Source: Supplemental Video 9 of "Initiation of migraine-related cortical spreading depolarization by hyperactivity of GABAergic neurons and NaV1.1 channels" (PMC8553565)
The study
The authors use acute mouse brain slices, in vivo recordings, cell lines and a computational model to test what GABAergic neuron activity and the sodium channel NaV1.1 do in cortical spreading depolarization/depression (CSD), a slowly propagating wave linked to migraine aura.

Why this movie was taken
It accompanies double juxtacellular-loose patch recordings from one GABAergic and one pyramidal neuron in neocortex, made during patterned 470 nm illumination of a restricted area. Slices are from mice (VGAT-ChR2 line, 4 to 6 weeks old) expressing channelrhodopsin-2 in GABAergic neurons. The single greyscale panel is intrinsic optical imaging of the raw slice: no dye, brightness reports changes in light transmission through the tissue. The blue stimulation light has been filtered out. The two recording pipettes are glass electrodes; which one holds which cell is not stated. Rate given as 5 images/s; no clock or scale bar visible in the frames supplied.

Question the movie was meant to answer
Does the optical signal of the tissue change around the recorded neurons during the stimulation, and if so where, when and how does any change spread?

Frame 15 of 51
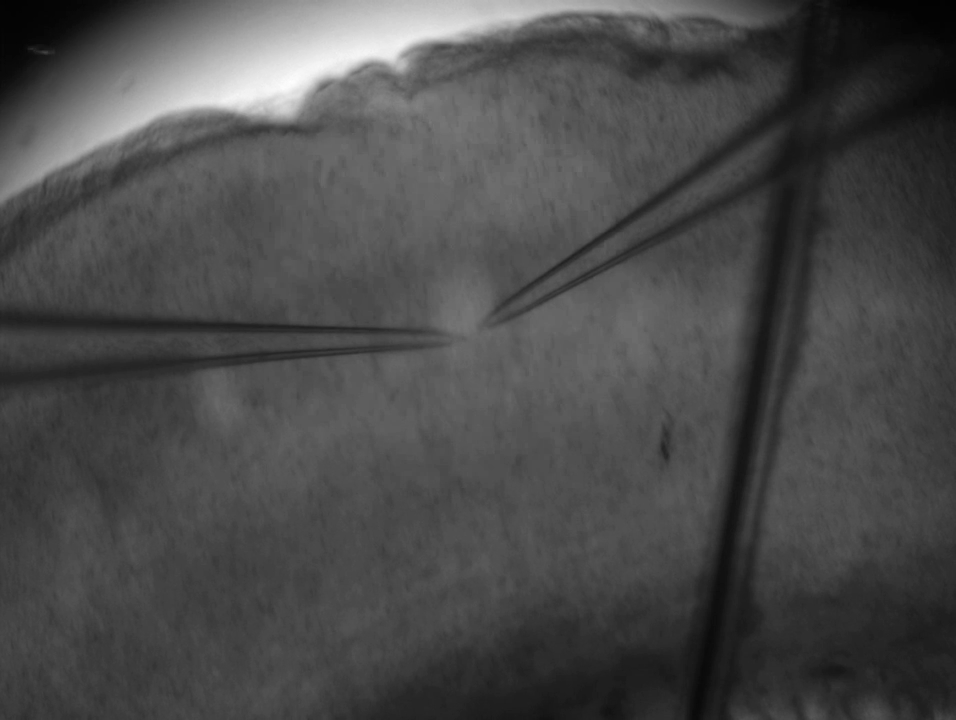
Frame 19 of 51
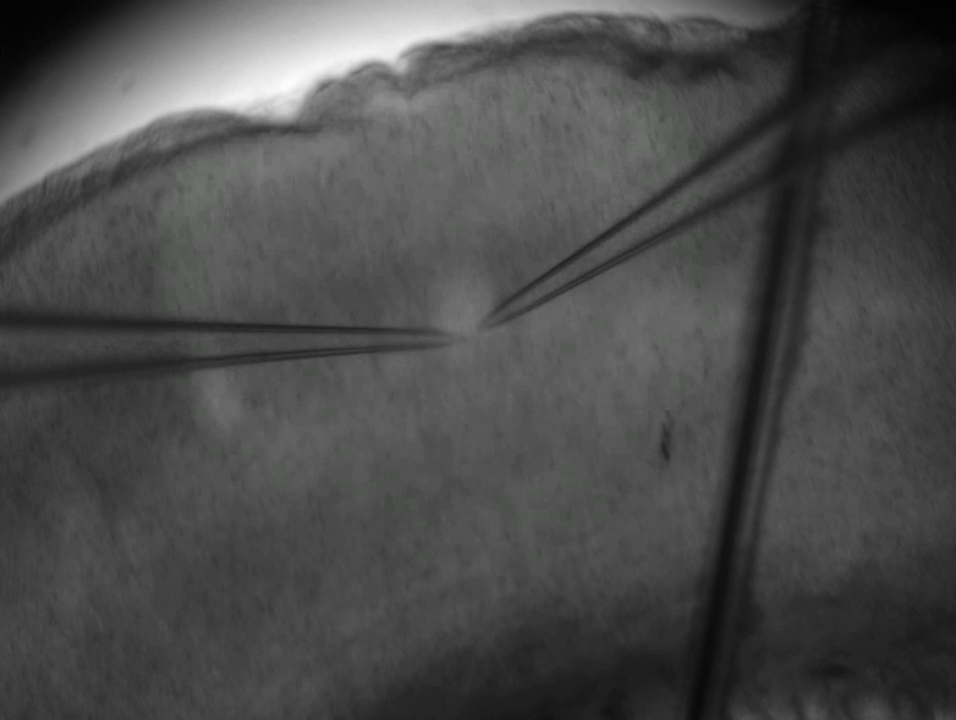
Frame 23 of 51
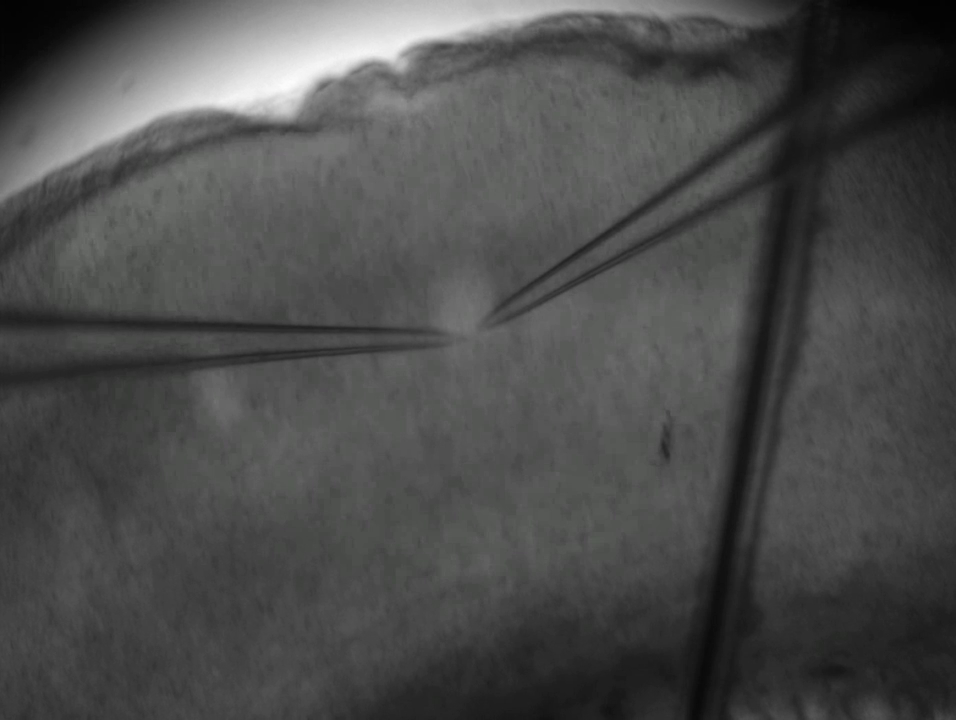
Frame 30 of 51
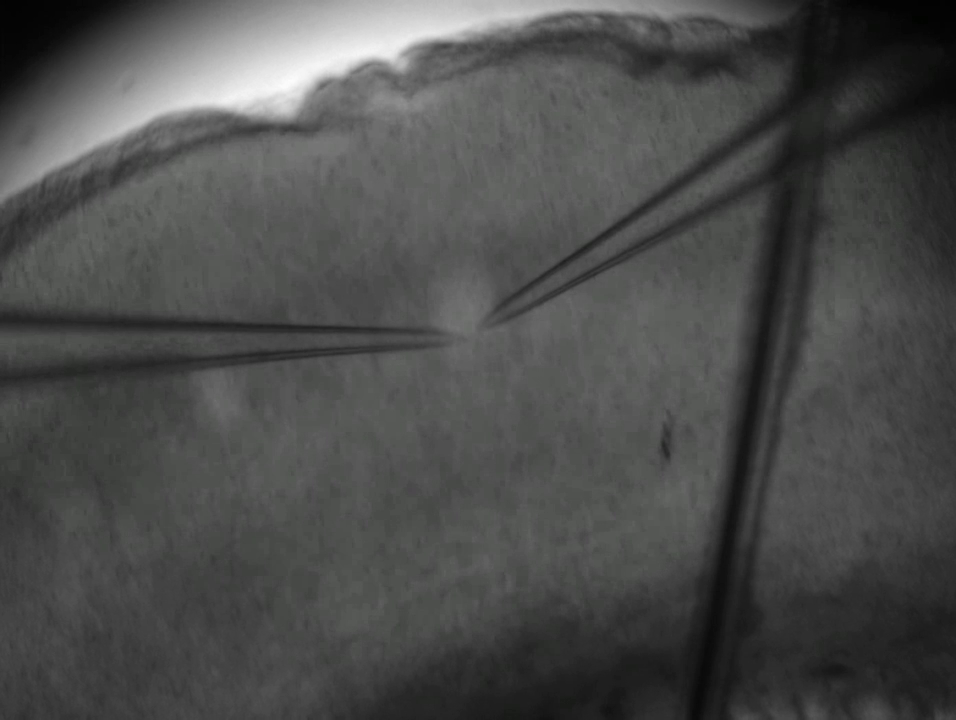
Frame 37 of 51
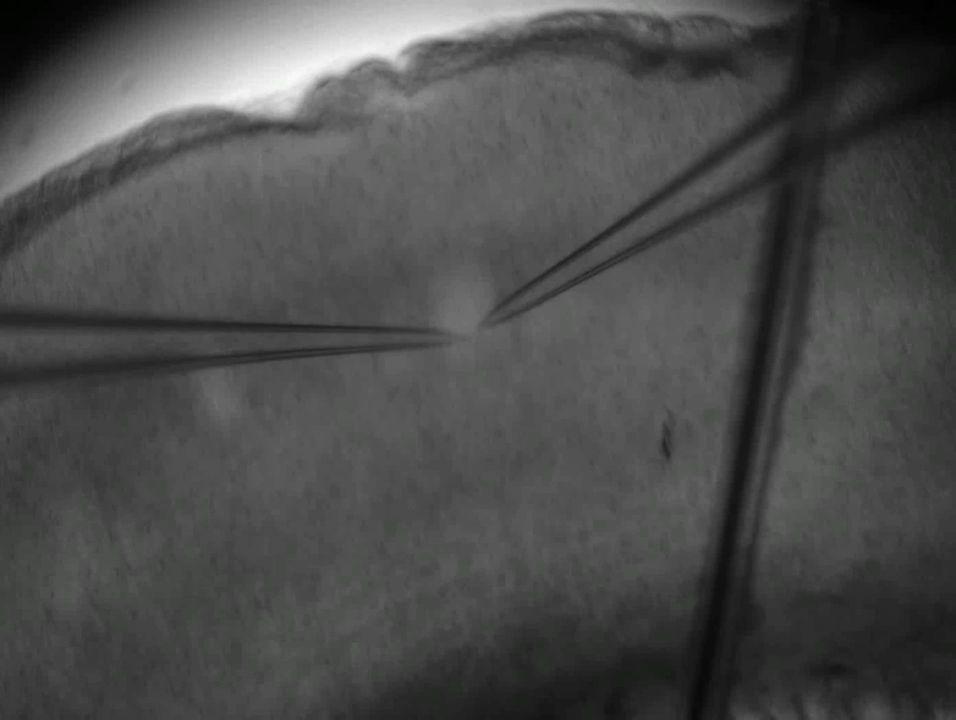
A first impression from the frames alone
A middle-layer band reverses sign early: it pales briefly, falls below rest, and lengthens along the layer. Seen: tissue beside the tips pales with the initial ring, then becomes a darker band by about frames 18 to 23. The band grows along the layer toward the left electrode's side and persists to frame 51, while cortex nearer the pia stays paler than at rest. Established: in other slice work a transmission rise is attributed to swelling, and a later fall to dendritic beading or another scatter increase. Inference: this layer may switch from swelling-dominated to scatter-dominated optics sooner, through different dendrite geometry, metabolic load or astrocyte swelling. Lengthening after the front argues against an effect confined to the illuminated spot.

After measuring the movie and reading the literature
A middle cortical layer darkens behind the wave
In one mouse brain slice, a middle layer brightened little as a spreading depolarization passed and then became darker than at the start of the film while layers above stayed bright; a second slice showed the same weak layer, but dark only beside the electrodes.

The claim rests on one slice and one event, and the file has no confirmed pre-light frames, so 'below rest' strictly means below the start of the clip. No test of cell or dendrite mechanism could be run.

Within that limit the darkening is real. After the pale ring leaves the electrodes, central mid-depth tissue ends 4-6% down and tissue 150 px to the right goes from +5.0 to -3.7%, while cortex nearer the pia peaks above 20% and ends near +11%. The dark area grows from frame 13 and mostly stabilises by frame 31. Bath brightness is steady and motion correction leaves the band. The first reader's geography was off: the strong arm runs right; leftward there are only weak fragments near -1%, below the left shaft, and tissue above that shaft stays pale. The core hardly brightens with the ring.

Does this layer switch sooner? Aligned to front arrival, the band differs from superficial tissue mainly by a small rise, 2-4% against 16-24%, with a fall of similar size and no greater speed. It differs from immediate neighbours by a larger fall, 4-6 points against 2-3, and it peaks earlier. So a weak rise explains the contrast with upper layers, but not everything: a stronger second phase in this layer is not excluded.

Other movies give limited support. A mid-depth strip of low late transmission appears in one of five, Video 6, but it falls below its pre-light baseline only beside the tips, and there the strip comes from a larger fall as much as a smaller rise. Video 2, KCl without light, darkens below baseline over a broad zone after a large rise, so neither light nor a small rise is necessary. In Video 7 illumination slowly brightens the core; it then looks dark against late frames but all 12 sampled tiles remain above early-train frames. A laminar strip below a true pre-stimulus baseline away from electrodes was seen in none of five. Part of the central darkening in Video 9 may therefore be loss of a light-raised baseline; the right arm, flat before the front, is not explained that way.

The paper uses these images for location and speed. Figs 3 and 8, Supp Figs S3 and S6 and the passages read describe no laminar sign. PMC5736969 already reports larger rises in layer 2/3 than deeper and a later fall, in anoxic rat slices. This is a new instance of a known kind, of modest interest.

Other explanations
1. Layer-specific stronger or earlier second phase, close to the first reader's idea (about 25%). For: larger fall than immediate neighbours in the main movie, and than deeper tissue in Video 6; earlier peak in the main movie. Against: not larger or faster than superficial tissue; n=1 slice with a full reversal.
2. Baseline raised by illumination before ignition (about 18% as main cause, may add to others). For: core ramps up before ignition; in Video 7 all 12 sampled tiles stay above the early-train baseline (+1 to +9% late), having been +1 to +10% before ignition; only small sub-tile patches look negative in the map. Video 6, with a pre-light baseline, is negative only at the tips. Against: right arm in the main movie is flat before the front yet goes +5.0 to -3.7%; Video 2 has a true baseline and no light.
3. Motion, refocus or pipette shadow (about 5%). Band survives warping and spans 320 px, but vertical tissue lift was not measurable, and Video 6's negative core lies between pipette tips.
4. Stimulus light off or fluorescence (about 2%). No square step; near-infrared filter used in most experiments.
5. Compression or tint (<1%): values change by about 1 point at most across frame 30-31.
Fast Green affects Video 2 near the puff (-40 to -55%) and could add to nearby darkening; hundreds of pixels away the -3 to -6% appears only behind the front.

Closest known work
Nearest, PMC5736969 (opened by passages): rat barrel cortex slices under oxygen-glucose deprivation. Transmittance rise is largest in L2/3 (38.5%) and smaller deeper; a later decrease is attributed to swelling then beading; L4 leads. Same: slice, transmittance, laminar amplitude, biphasic sign. Differs: anoxic. Left as new: in one normoxic, light-ignited slice, a mid-depth strip below the clip's baseline within about 40 s while layers above stay bright. I saw only passages, not its figure traces, so even this may be visible there.
PMC3430631 (opened by passages): multiphasic signal in hypoxic hippocampus; no neocortical layers.
PMC6305551 (opened by passages): transient transparency rise, then tissue expansion and lift; relevant to the motion rival.
PMC12136302 (opened by passages), same group: faster propagation superficially; no laminar sign reversal in passages read.
PMC10408042 (opened by passages): IOS with L2/3 recording at KCl ignition; no layer comparison in passages read.
Not opened: PMC3137632, PMC8094470, and non-open work by Andrew, Joshi and Aitken cited in PMC5736969.

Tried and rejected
Lamp change: bath stable. Tissue drift: measured, warped, band survives. Square light-off step: none; Video 6's lit square is clear in difference maps, a positive control. One proportional decay, or one common fall, for all depths: both rejected (r=0.35; tile falls 3.2-6.1 on average across peak classes). First Video 7 baseline mixed light-on frames and was discarded, then redone. The half-fall column in a check is faulty (negative lags) and unused; timing is from a check. Depth lines were hand-drawn. Video 6 depth bins exclude the electrode strip and average along the slice, and early peaks there are hidden by the light. Video 8 unusable (dye).

